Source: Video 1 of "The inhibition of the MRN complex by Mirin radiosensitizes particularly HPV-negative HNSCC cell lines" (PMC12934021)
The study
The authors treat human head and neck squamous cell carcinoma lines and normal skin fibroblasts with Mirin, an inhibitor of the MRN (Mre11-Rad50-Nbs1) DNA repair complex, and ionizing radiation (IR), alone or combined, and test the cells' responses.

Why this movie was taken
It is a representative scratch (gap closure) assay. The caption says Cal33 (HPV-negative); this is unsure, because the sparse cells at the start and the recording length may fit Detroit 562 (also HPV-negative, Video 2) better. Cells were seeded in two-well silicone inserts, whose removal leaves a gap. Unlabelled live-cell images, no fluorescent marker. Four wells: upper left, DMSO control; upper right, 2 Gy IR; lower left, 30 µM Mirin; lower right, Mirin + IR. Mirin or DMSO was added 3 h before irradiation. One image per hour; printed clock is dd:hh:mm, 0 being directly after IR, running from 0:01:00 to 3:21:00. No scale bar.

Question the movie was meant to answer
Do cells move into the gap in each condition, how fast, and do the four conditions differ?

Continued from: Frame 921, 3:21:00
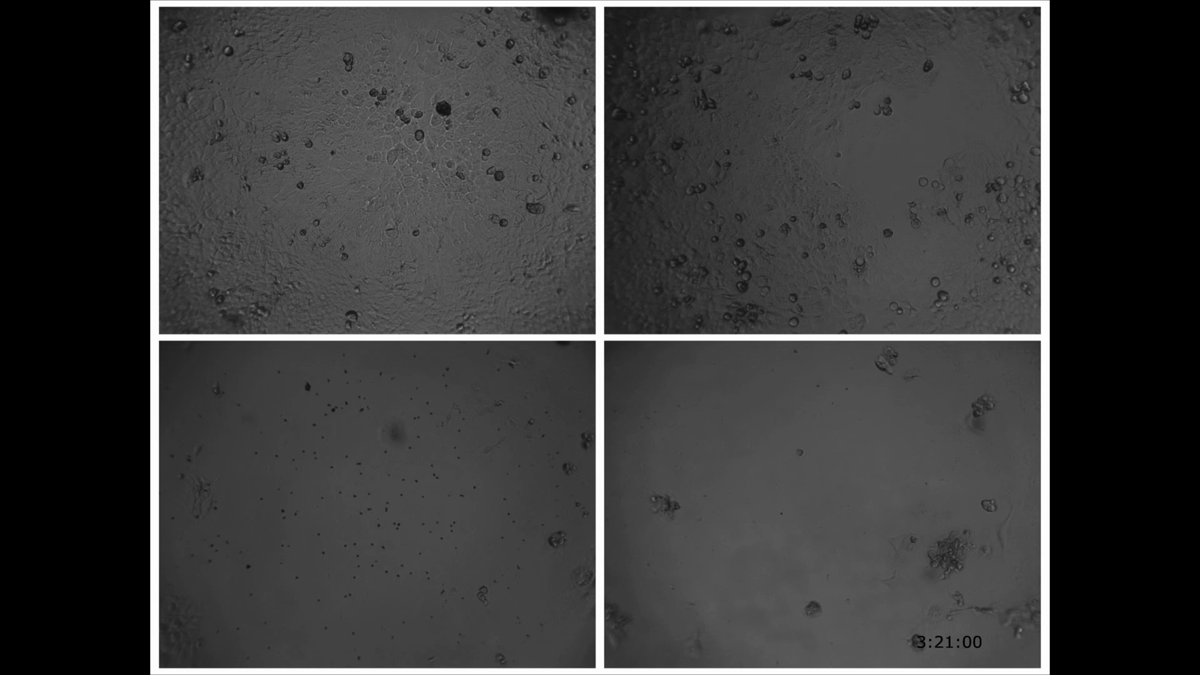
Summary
Carcinoma cells close a gap by crawling with lamellipodia, holding together as sheets and dividing to supply more cells. In the control, sparse islands spread and divided for about a day with little net advance, merged into a sheet by about 28 h, and pushed in from both margins after about 40 h. Migrants ahead of the sheet also divided. The sheets met at about 71–72 h and sealed the gap by 84 h, after which movement slowed and cobbled outlines sharpened.

After 2 Gy, cells kept rounding, dividing and re-spreading. Their islands joined between about 34 and 60 h, and the fronts met along the lower gap at 88–91 h, leaving about an eighth of the open area at 93 h. Double-strand break repair with a temporary cell-cycle delay could explain this, though neither is visible.

In Mirin-only, several groups kept the same outlines for 93 h, as dead or paralysed cells would, while others clumped and made brief protrusions late. Mirin + IR cells rounded up, from about 9 h, and later contracted into clumps; at least one appeared to divide and one crawled into the gap. No advancing front formed, probably through arrest, weak adhesion and death combined.

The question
The movie answers the question partly. Cells fill the gap fully in the control, later and incompletely after 2 Gy, and not with Mirin, with or without IR. The open area, relative to 0:01:00, is similar in control and 2 Gy at 1:00:00 (about 90%), then 70% and 76% at 2:00:00, 18% and 52% at 3:00:00, and 0% and 13% at 3:21:00. Mirin + IR stays near 90%; specks prevent the same measurement in Mirin-only, but its gap is open to the end.

The order is clear in these wells, but front speeds cannot be given without a scale bar, and migration cannot be separated from division, survival and adhesion. Single wells with sparse, unequal starting margins (0:01:00) limit the comparison, and whether IR adds to Mirin cannot be judged. In the companion carcinoma movie, with dense margins, the 2 Gy well closed before the control, though its gap began narrower, and both Mirin wells narrowed their gaps more slowly. The delays here may therefore depend partly on cell number. That companion control sealed at about 12 h, within the 10–18 h tabulated for Cal33, whereas this one took about 84 h; the two captions may be exchanged.

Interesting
First, the two Mirin wells fail differently. Part of the Mirin-only population is unchanging from the first hours, whereas Mirin + IR cells round, compact and stay active. The static cells may have died or been damaged before recording, the specks, possibly precipitate, may mean unequal drug exposure, or radiation may push Mirin-treated cells into faulty mitosis; Mirin is known to weaken the radiation-induced G2/M checkpoint (PMC3642328). Confidence is high that they do not move, low on why. Replicate wells, viability and caspase dyes, a histone reporter and washout would test this.

Second, control closure starts late, as cell number rises and islands merge. Division may therefore set its pace more than crawling speed. Confidence is moderate. Cell tracking, matched confluent margins and a proliferation block such as mitomycin C would separate the two.

Third, round cells accumulate in the 2 Gy well between 3:00:00 and 3:21:00 even as its fronts advance. They could be dividing, dying after faulty mitosis or loosely attached. The closed control also carries many round cells, so radiation need not be the cause. In the control, one giant flat cell rounded and condensed at 65–66 h, showing that such failures occur without treatment. Phospho-histone H3, caspase and γH2AX staining, with tracking of each round cell, would distinguish these.

